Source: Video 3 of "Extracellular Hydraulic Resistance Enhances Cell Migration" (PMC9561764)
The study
The authors film single MDA-MB-231 human breast cancer cells moving on flat glass in ordinary medium (DMEM, about 0.001 Pa.s) or in medium thickened with 1% methylcellulose (MC, about 1 Pa.s), and use drugs and knockdowns to test what ion transport, actin and calcium do in migration.

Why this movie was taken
It is cited where the sodium-potassium pump (NaK) is blocked with ouabain. Drug-treated cells were pre-incubated for about 2 h before thick medium was added. The images are transmitted-light DIC with a 10x objective; there is no fluorescent marker. Two clips, labelled 3A and 3B, play one after the other, each with a left and a right panel. The frames do not say which clip or panel is which medium, control or drug, or which dose (25 or 50 µM was used in the study). The clock appears to be hours:minutes and to run from 00:00 to 05:00 in each clip, with images every 10 min. Scale bar 100 µm.

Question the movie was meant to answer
Does blocking the NaK pump affect how cells move, and does any effect depend on the viscosity of the medium?

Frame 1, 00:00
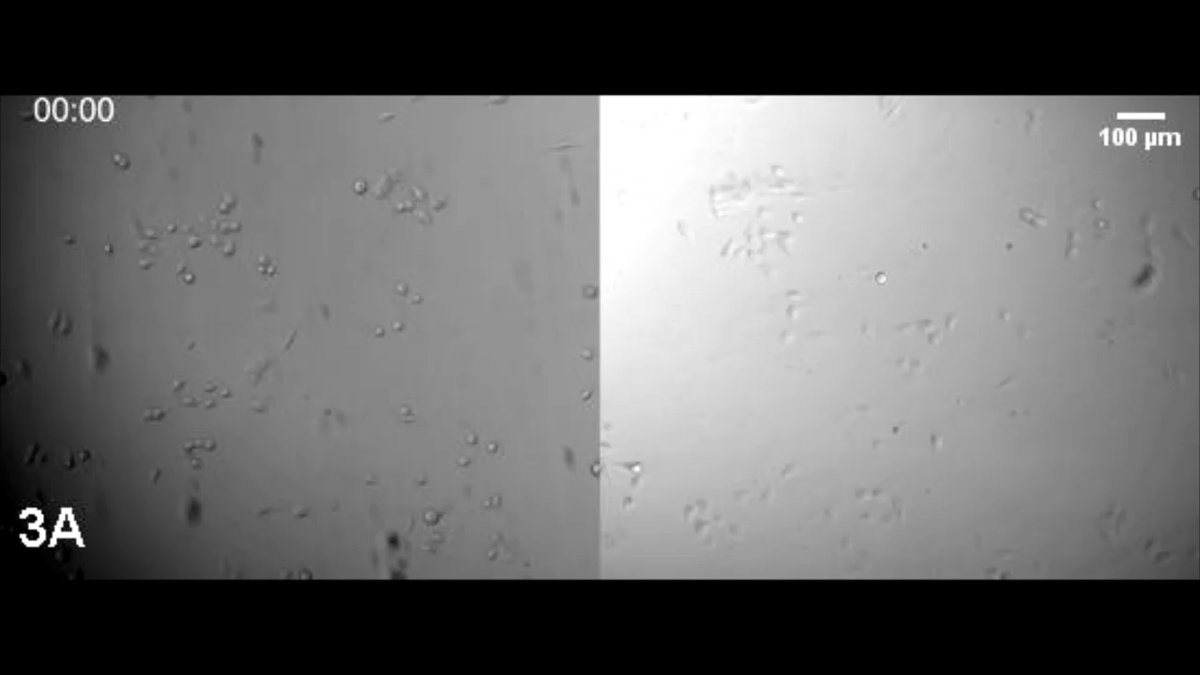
These are MDA-MB-231 cells, mesenchymal breast cancer cells that crawl individually on glass: actin polymerisation pushes a lamellipodium forward, adhesions grip the substrate, and myosin pulls the rear along. The NaK pump, spending ATP to export three Na+ for two K+ imported, underlies this machinery. It sets the gradients that drive Na+/H+ exchange and Na+/Ca2+ exchange, and it holds cell volume and membrane potential steady. Ouabain should therefore let Na+ build up and K+ run down, with possible knock-on effects on swelling, Ca2+ and actomyosin. Thick medium adds hydraulic and drag load at the leading edge, yet in other work many adherent cells spread and move faster in it, so the test is whether that response needs the pump.

At time zero the two populations already differ. In the left panel most cells are compact and rounded, singly or in loose groups, with few elongated ones, suggesting weak spreading. In the right panel most cells lie flatter and irregular or spindle-shaped, with only a few round, refractile ones, although the uneven illumination there also lowers contrast. Rounding could reflect ouabain pre-incubation, but incomplete attachment or the medium could also explain it, and the panels are unlabelled. Motility cannot be judged from one frame.

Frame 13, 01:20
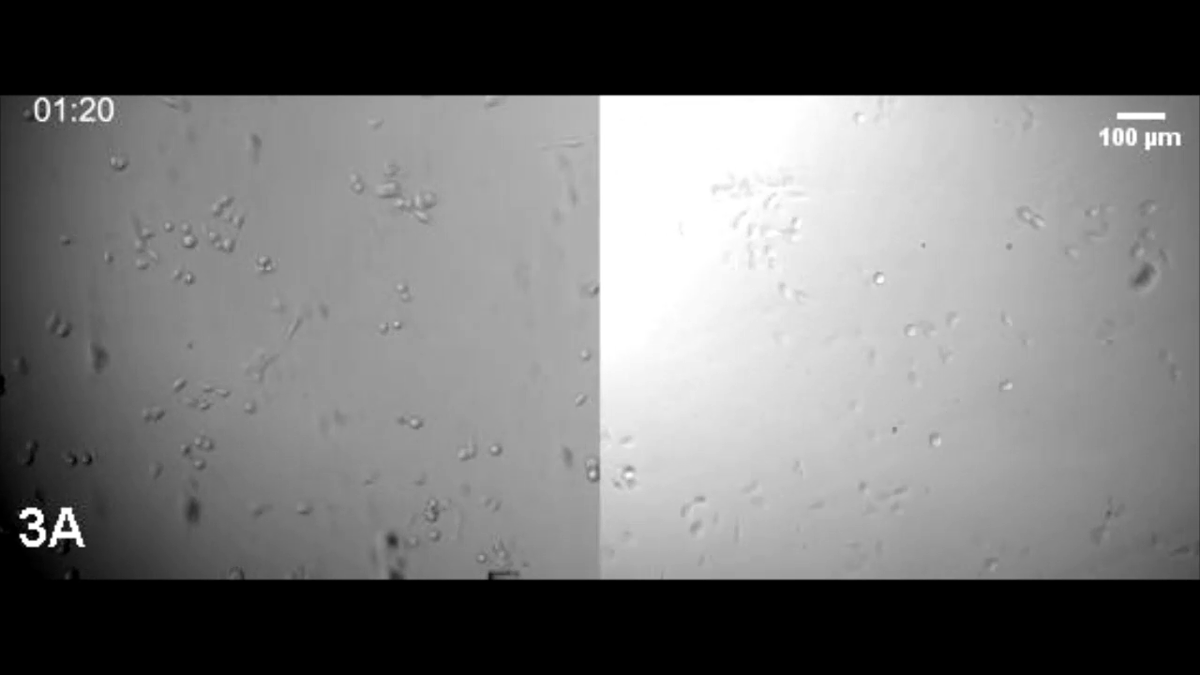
The flatter cells in the right panel are actively crawling, while most of the compact cells in the left panel largely hold their ground. On the right, the crowded group near the top rearranges stepwise, a pair just below it swivels from stacked to side by side and then oblique, and a row of cells in mid-field breaks up. Shifts of tens of micrometres in 80 min fit repeated protrusion, adhesion and rear retraction. A few of these cells become rounder and more refractile, perhaps by retracting or preparing to divide.

On the left, cells jostle within their groups, but most isolated ones stay close to their starting positions and remain round. One large round cell low in the field gives way to a cluster of smaller bodies by 00:50, possibly a division. Persistent rounding makes simple delayed spreading less likely. Weak protrusion or adhesion is probable, and pump block could cause it, but the unlabelled panels cannot assign the cause.

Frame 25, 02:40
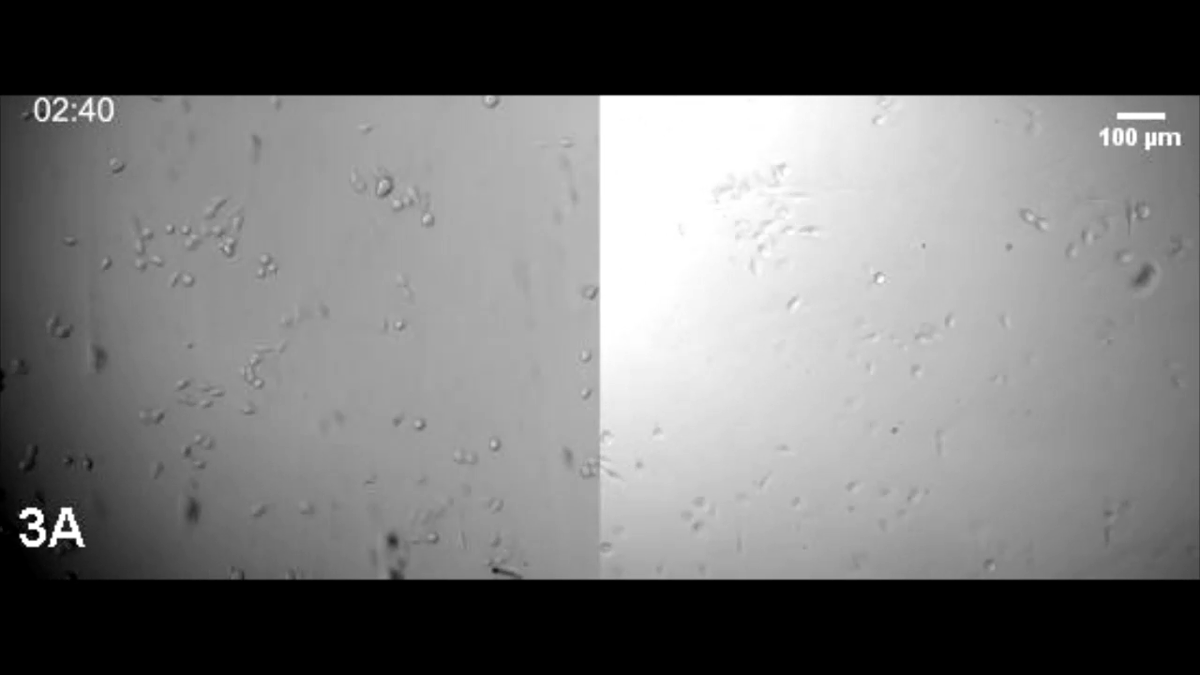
Several right-hand cells complete mitosis while their neighbours keep crawling. Three mid-field cells that had been round and refractile at 01:20 each become two touching bodies, one at 01:30 and two at 01:50, and each pair then flattens or moves apart by 02:40. Rounding for about 60 to 80 min, a split into two similar bodies and respreading fit mitosis followed by cytokinesis, so in these cells the rounding belonged to the cell cycle rather than to failed adhesion. The bright cell at the panel's left edge, with neighbours drawn in against it, also broadens and flattens by 02:10 as the group disperses, perhaps another division.

The rest of the right-hand population relocates by a median of about 17 µm per hour. Below the crowded group, one of the pair moves up to join it by about 02:10, while its partner contracts into a compact body and then stays put. One round cell nearby never spreads.

Most left-hand cells shift only about 5 µm per hour, close to the tracking error. Some of them still reshape: the low cluster flattens by 01:40, and a spread cell in mid-field gives way to a string of compact bodies. One large cell in the top group rounds from about 01:50, possibly before mitosis; sodium-driven swelling is another possibility, but a single cell cannot establish pump block.

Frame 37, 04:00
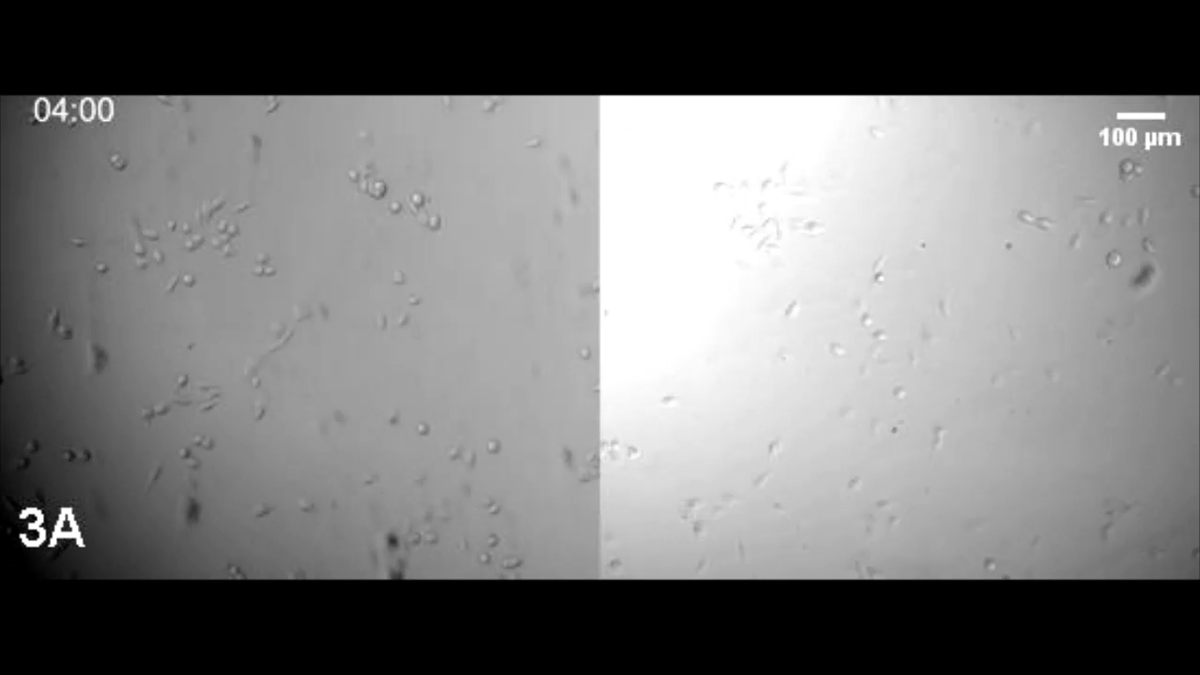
Left-hand cells can still spread when they have neighbours to follow, since the string of compact mid-field bodies flattens from about 03:00 into a thin, nearly continuous chain. Those cells can therefore polymerise actin and adhere. The top group does the opposite: several members round up and separate by 04:00. Its enlarged cell loses its smooth outline around 03:00-03:20, and compact bodies then lie at that spot. This suits division better than sustained swelling, though overlapping neighbours obscure it. Many isolated round cells still barely move.

On the right, the crowded group reshuffles and loosens, while the mid-field row scatters and several members become compact and refractile. Near the right edge, a round cell and its elongated neighbour shift upward together by roughly 70 µm, and another cell becomes large and round from about 03:30, perhaps approaching mitosis. The contrast in shape is narrowing, but the contrast in movement is not: the median shift is about 14 µm per hour on the right and 6 µm per hour on the left. Compactness alone is thus a poor guide to motility here. A pump effect remains unassignable.

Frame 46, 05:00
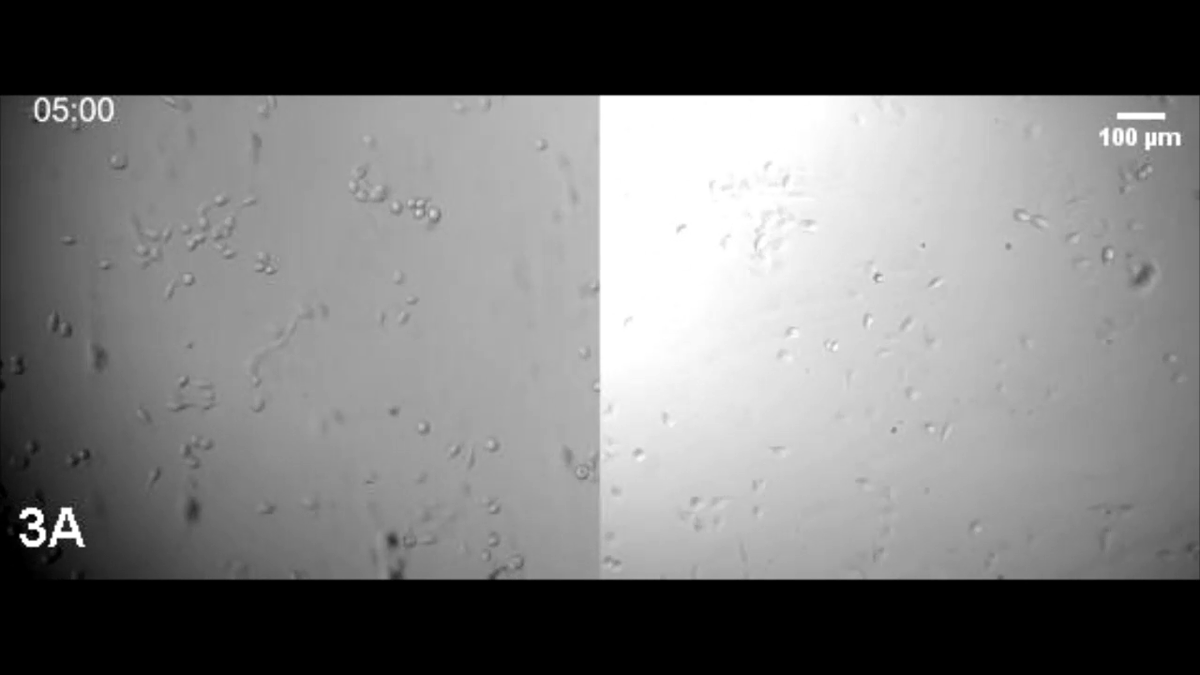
Right-hand cells finish the clip still crawling and dividing. One compact mid-field cell stays single until 04:40, then appears as two touching bodies at 04:50 and 05:00, which fits cytokinesis. A round cell near the upper right edge gives way to adjoining bodies at about the same time, possibly also a division. The large round cell below it becomes two-lobed at 04:10 and two adjoining bodies at 04:20, but only one smaller compact body is distinct from 04:40. Mitosis is therefore likely there; one daughter may have flattened or lie over the other, or the furrow may have regressed. Below the crowded group, an elongated cell shifts by tens of micrometres and rounds up, while the group's lower half draws into a tighter cluster, probably as protrusions retract and contacts re-form.

On the left, the thin chain persists and the low cluster rearranges, but many isolated round cells stay in place. Several top-group cells draw close together, by aggregation or division. Actin and adhesion therefore operate in both populations, but movement remains unequal to the end: the median shift is about 18 µm per hour on the right and 6 µm per hour on the left. That could fit pump block on the left, but a faster response to thick medium on the right would look the same.

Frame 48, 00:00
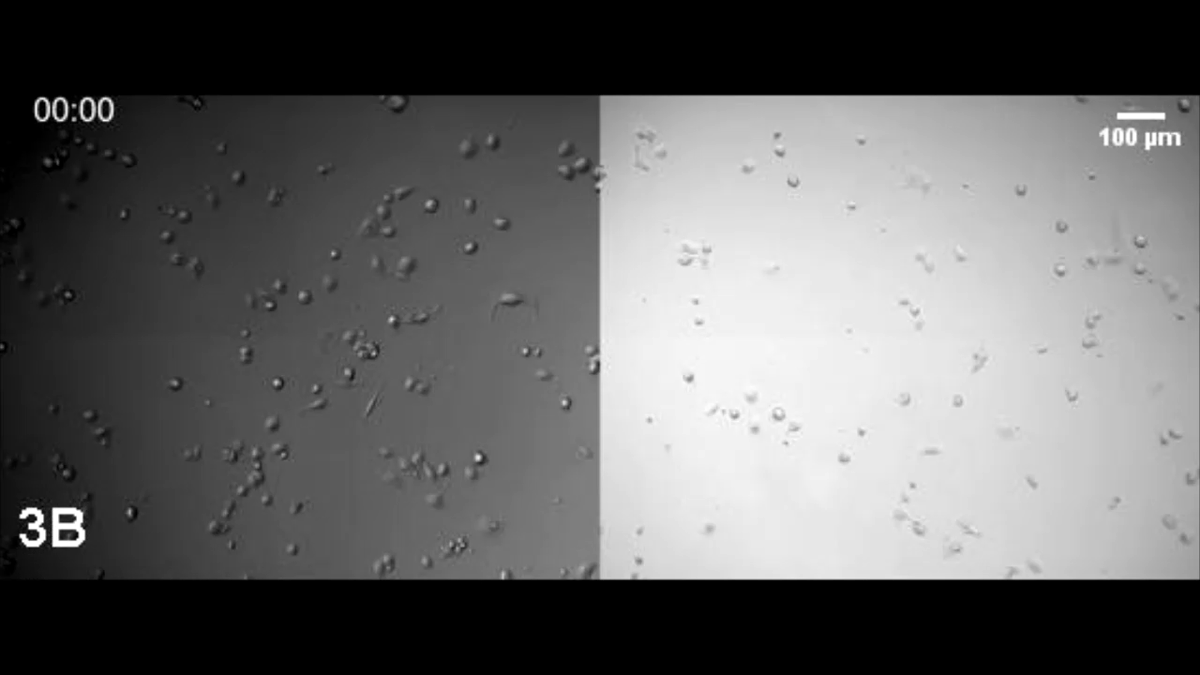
The cells are now different populations, since clip 3B restarts the clock; nothing here continues from 3A. At this starting point both populations mix weakly spread and spread cells, so adhesion and actin assembly are working to some degree in each. On the left, most cells are compact, singly or in loose clusters, but a few in mid-field are drawn into spindles, and one stretches between thin, arched processes. On the right, round cells lie among flatter, irregular ones, with cells somewhat sparser than on the left.

The two sides therefore start closer in shape than in 3A. If one side is ouabain-treated, about 2 h of pump block has not produced an obvious difference in rounding or swelling at this resolution, although the uneven illumination hides thin lamellipodia. Rounding alone is thus a poor marker of pump inhibition. The more useful test is which cells go on to protrude and relocate, bearing in mind that the denser left population has more neighbours to obstruct or hold it.

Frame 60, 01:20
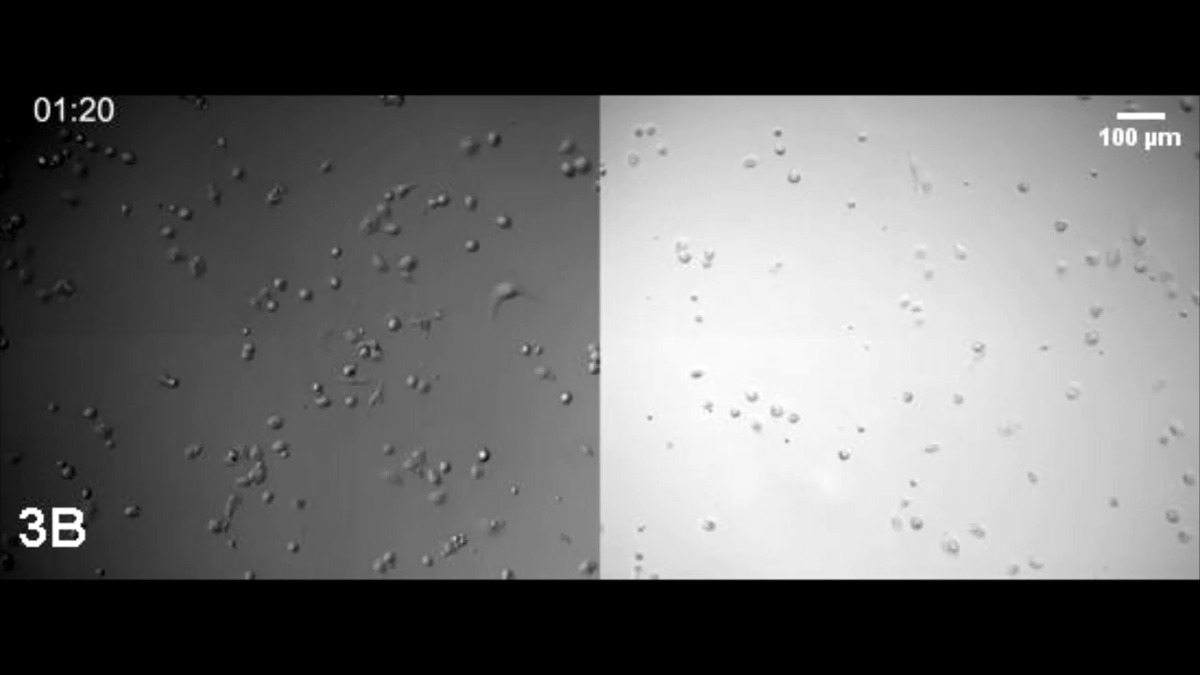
Both populations stay almost where they are, remodelling their shape without travelling: the median shift is under 5 µm per hour on each side, near the tracking error. On the right, an irregular spread cell in mid-field pulls into a rounded body by about 00:40 and keeps a thin tail through 01:20, which fits myosin-driven contraction with a rear adhesion still holding. The loose upper-left group likewise resolves into compact bodies, while many isolated round cells barely move. Retraction is not universal, because a flat cell in the upper mid-field draws out into a spindle by 01:20.

On the left, the arched cell remains spread while reshaping its processes, and several cells in the lower chain elongate into a strand by about 01:00 that has broken by 01:20, showing working actin and adhesion. One bright round cell in the upper mid-field pinches into two lobes by 00:10 and stays two-lobed to 01:20. That could be an incomplete division, a blebbing cell or a neighbour lying against it. Most neighbours stay put.

Actin assembly and contraction therefore continue on both sides, but neither side turns them into migration. Pump block could cause this by disturbing ion gradients, and it could apply to one side or both; without labels, medium or adhesion differences remain possible.

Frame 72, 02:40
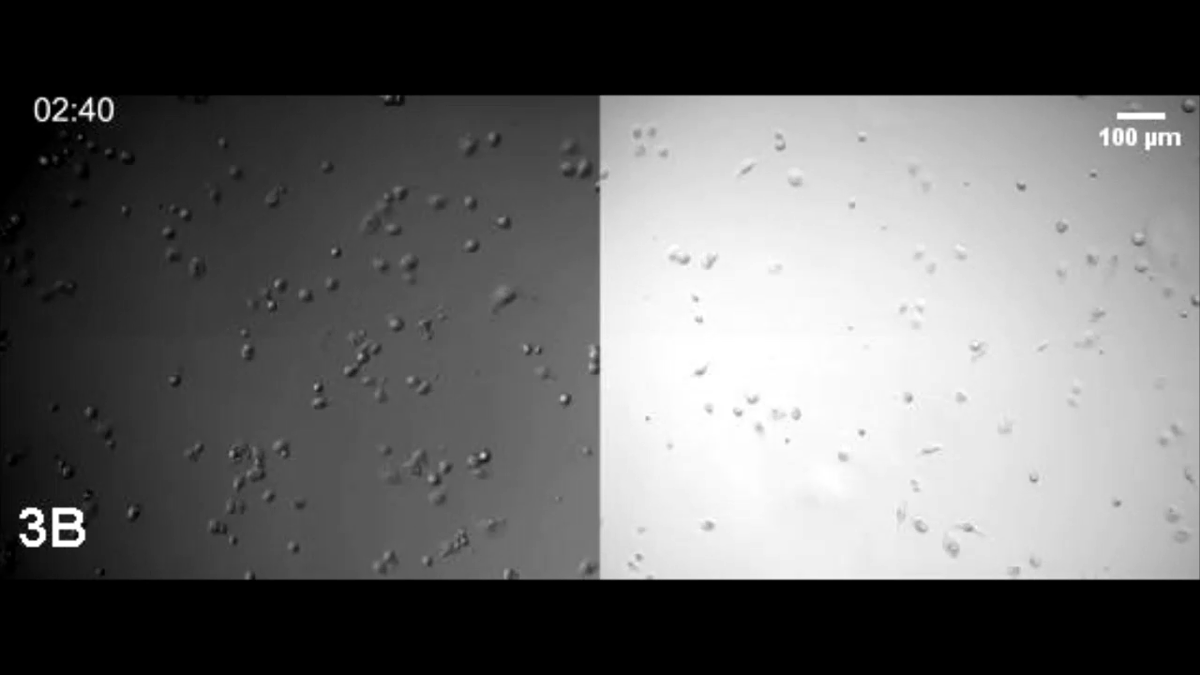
Cells on the right now re-extend and one probably divides, while the best-spread cells on the left retract. On the right, a large round cell in mid-field pinches from 01:30 and lies as two adjoining bodies from about 01:50 onward, which fits cytokinesis. An upper-left cell draws out into a spindle, a mid-field round cell grows a pointed tail from about 01:40, and a lower cell sends out two opposed processes from about 02:10. Their actin, adhesion and division machinery therefore works. Net displacement remains small, about 3 µm per hour on both sides, and many neighbours stay round.

On the left, the arched cell shortens from about 90 to 75 µm, and a thin spindle shortens into a compact body, probably through actomyosin contraction with adhesion release. The two-lobed cell becomes a single flattening oval by about 01:40, so it did not complete a division.

Round bodies appear on bare glass on the left for a single image and are gone 10 min later, which suits floating cells drifting past; none do so on the right. A medium 1000 times more viscous should slow such settling and drift enormously, so the left is probably the thin medium and the right the thick one. That says nothing yet about which cells, if any, have the pump blocked.

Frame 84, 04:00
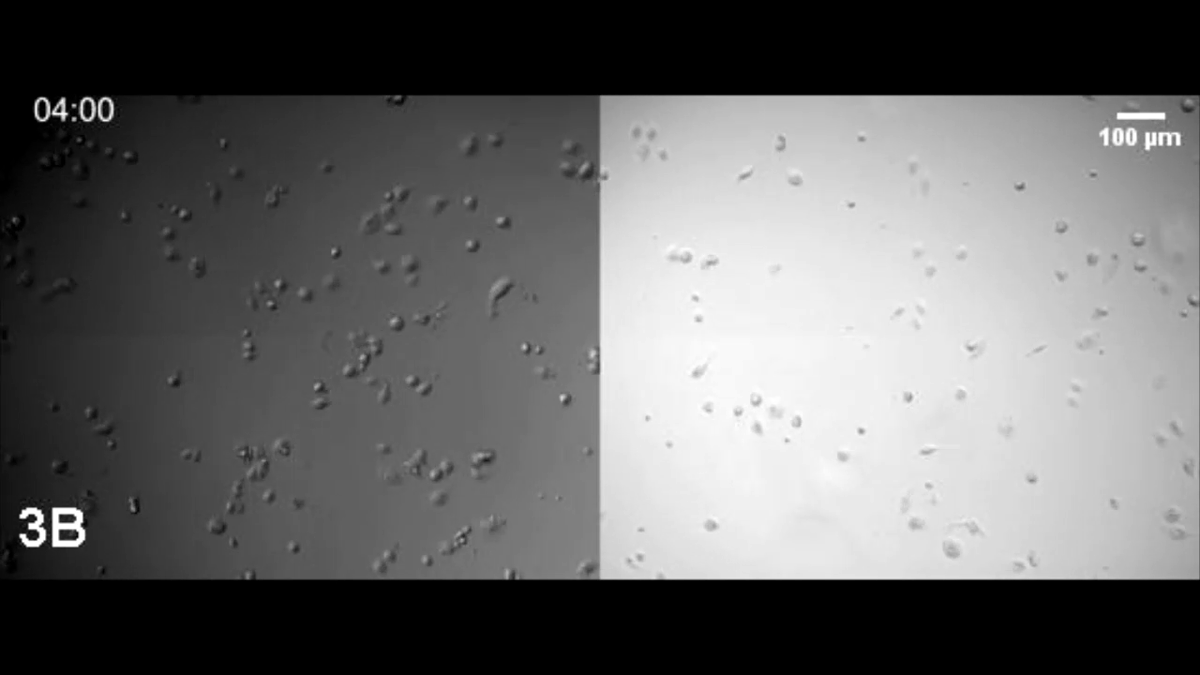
Most cells in both populations stay where they are while a minority keep reshaping, so actin-driven protrusion continues without producing much migration; the median shift is still about 3 µm per hour on each side. On the left, the formerly arched cell holds a short tail and then draws out from about 75 µm at 02:40 to nearly 100 µm by 04:00. Its withdrawal at 02:40 was therefore a reversible phase rather than loss of spreading capacity. A cell below the mid-field cluster draws its long, beaded process back toward its body, leaving a teardrop by 04:00. In the lower group, a bright round cell dims and becomes lumpy after about 03:20, through respreading, blebbing or division.

On the right, the mid-field cell that had rounded early respreads, pushing out a flat sheet beside its body from about 03:20. The spindle, the tailed cell and the lower cell with two opposed processes largely persist, and the two bodies from the earlier split stay side by side.

Shape change without relocation suggests weak polarity, or adhesions that do not turn over productively. Disturbed ion gradients could do this, but neither side is identifiable as pump-blocked. Persistent round cells on both sides show no measurable progressive swelling at this resolution.

